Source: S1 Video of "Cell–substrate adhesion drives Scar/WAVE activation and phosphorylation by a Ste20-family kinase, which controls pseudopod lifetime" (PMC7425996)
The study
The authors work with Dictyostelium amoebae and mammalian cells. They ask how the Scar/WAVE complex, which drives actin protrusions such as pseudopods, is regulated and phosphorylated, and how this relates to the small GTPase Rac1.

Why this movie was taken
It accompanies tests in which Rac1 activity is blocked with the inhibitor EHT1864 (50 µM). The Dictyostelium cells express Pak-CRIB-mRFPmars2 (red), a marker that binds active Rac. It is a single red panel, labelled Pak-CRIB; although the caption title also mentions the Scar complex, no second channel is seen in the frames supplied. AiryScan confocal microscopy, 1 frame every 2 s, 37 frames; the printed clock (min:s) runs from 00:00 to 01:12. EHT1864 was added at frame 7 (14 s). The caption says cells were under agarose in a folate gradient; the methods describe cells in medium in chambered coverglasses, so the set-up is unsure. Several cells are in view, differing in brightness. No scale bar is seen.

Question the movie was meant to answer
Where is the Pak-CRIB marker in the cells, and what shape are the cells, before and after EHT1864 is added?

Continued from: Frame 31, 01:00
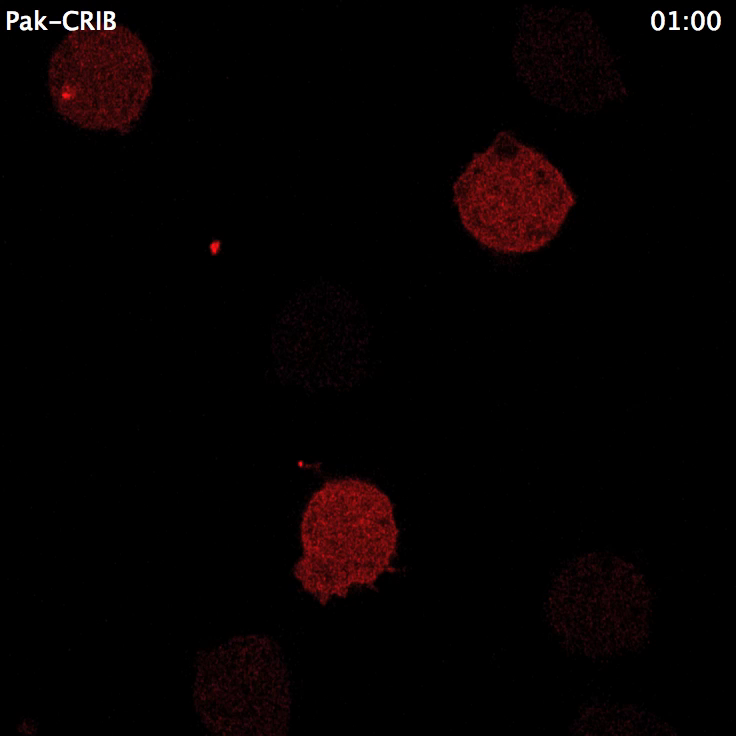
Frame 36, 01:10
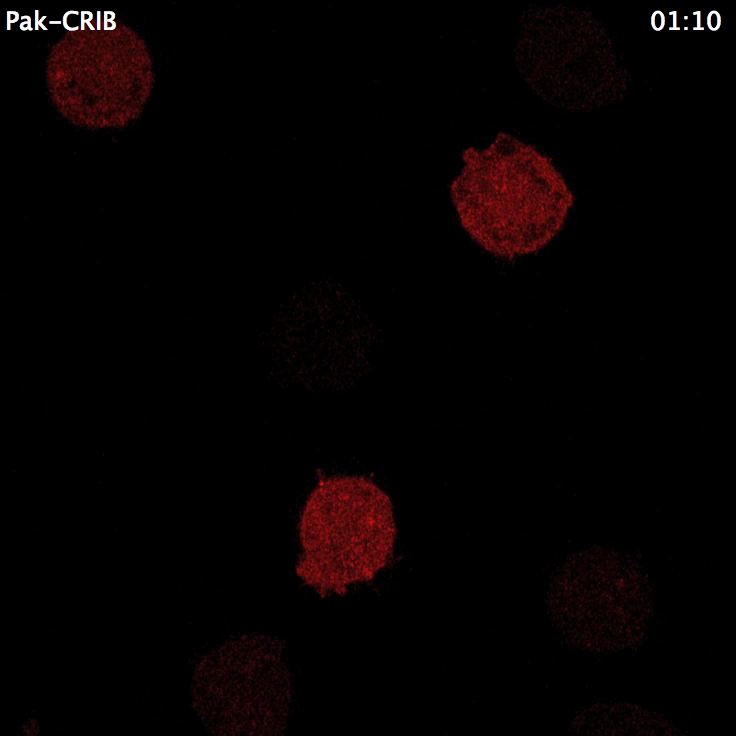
Forty-six to 56 s after EHT1864, the Rac block persists: Pak-CRIB stays mostly cytoplasmic, and no amoeba rebuilds a broad patch, yet small surface changes continue. By 62 s the close-up cell carries a new thin, straight spike, about a third as long as the cell is wide, with no patch at its base; it has faded by 70 s. The focal plane is steady now, so this is probably a filopodium growing, or swinging into view, without a patch of active Rac. A spot on a thin thread also shifts to that cell's edge by 68 s, probably a spike retracting, although a drifting particle could look similar. The blunt bulge and short stubs remain, so the cell has not rounded completely.

The third cell pushes out a knob from 62 s, rounded by 66 s and kept through 70 s. It fills with probe with no preceding patch, so it is probably a small bleb driven by cortical pressure. Dictyostelium lacking both Scar and WASP cannot bleb because dDia2 is overactive (PMC5800805), so a bleb would imply a milder state here. The neighbouring pocket stays dark and thin-rimmed; free probe should enter a bleb quickly, so a vacuole against the membrane fits better.

The ruffled cell stays disc-shaped, and its bright spot moves edgeward and fades without making a protrusion, more like an internal vesicle or particle than a productive Rac site.

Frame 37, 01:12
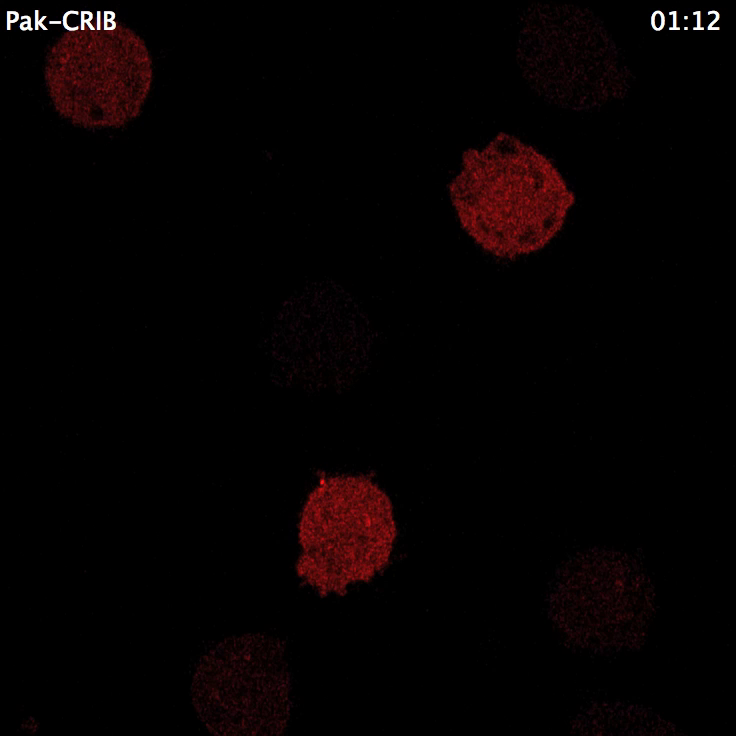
Fifty-eight seconds after EHT1864, the Rac block still holds at the end of the movie: Pak-CRIB stays spread through the cytoplasm and no amoeba has rebuilt a broad patch for over 30 s, against gaps of a few seconds in the two active cells before drug. The third cell's knob becomes lower and blends into the edge, while the neighbouring pocket stays dark, consistent with a small bleb being reabsorbed and a vacuole lying against the membrane.

In the close-up cell, the spot at the base of a short spike brightens but pushes out nothing new, so it is probably folded or retracting membrane, though a trace of active Rac is possible. Its blunt bulge and stubs persist.

Overall, these cells lose Rac patches and ruffles about 20-24 s after drug, in several cells at once, but keep small spikes and bumps, suggesting that these need less Rac activity. They also look rounder, though part of that comes from the higher focal plane. Without a Scar/WAVE signal or a mock addition, the link to the drug and to Scar/WAVE remains inferred.

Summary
Exchange factors load Rac1 with GTP at the membrane; Rac1-GTP helps activate Scar/WAVE, and Arp2/3 then builds the branched actin that pushes out pseudopods and ruffles (known from other work, PMC9481577). Pak-CRIB marks the GTP-bound Rac. From 00:00 to 00:14 two amoebae made patches at jagged, protruding edges, and patches dispersed and re-formed elsewhere within 2-4 s; a third was mostly diffuse. After EHT1864 at 00:14, new patches still formed: the close-up cell had its broadest active zone at 00:24-00:30, the ruffled cell made small spots until 00:34, and a faint cell built a patch that grew until 00:34-00:36. All of these patches were lost between 00:34 and 00:38, and the close-up cell's ruffles collapsed. No broad patch returned by 01:12. Cells then looked rounder and smoother but kept stubs, spikes and small bumps. The focal plane rose from near the substrate between 00:46 and 00:54, which exaggerates this rounding.

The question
Before EHT1864, Pak-CRIB filled the cytoplasm and was enriched at ruffled or protruding edges of irregular, lobed cells (00:00-00:12). This pattern outlasted drug addition by about 20 s, most clearly in the close-up cell (00:24, 00:30). Afterwards the probe was almost entirely cytoplasmic and cells were rounder, with short projections (00:38, 00:50, 01:12). The movie answers clearly for marker location: loss is seen in the close-up cell, the ruffled cell and a faint cell, while the third had few patches to lose. In untreated cells of the same study (S2 Video, a different set-up) edge enrichment never lapsed in two minutes, so a 34 s absence is unusual. It answers only partly for shape, because focus changed and rounding was incomplete. Without a mock addition, it cannot prove that the drug caused the change, and it shows no Scar/WAVE signal.

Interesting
First, cells kept or built patches for 20 s after drug, then lost them within about 4 s of one another. Synchrony across the field fits the drug reaching all the cells late better than each cell crossing its own threshold, although positive feedback could sharpen the fall. The chamber was also jolted at 00:26, perhaps by pipetting, so the true exposure time is unsure. Confidence is low to moderate. Imaging a fluorescent tracer in the added medium, at several doses and with a mock addition, would separate these.

Second, thin spikes persisted as patches vanished at 00:38, and a new one appeared at 01:02 with no patch and a steady focal plane. Filopodia may need less active Rac, fitting formin and VASP activity; cells without Scar and WASP make excess dDia2 filopods (PMC5800805). Some spikes are probably retraction fibres, and the increase around 00:38 may partly reflect a plane nearer the substrate. Confidence is moderate for persistence, low for mechanism. Imaging VASP and F-actin in volumes, with formin mutants, would test it.

Third, before drug, lobes often outlived their Pak-CRIB enrichment (00:06-00:14). Rac may be needed to start or remodel a protrusion more than to maintain its shape. Confidence is moderate. Imaging Pak-CRIB with Scar/WAVE and a membrane marker, which corrects for folded membrane, would test the order of events.

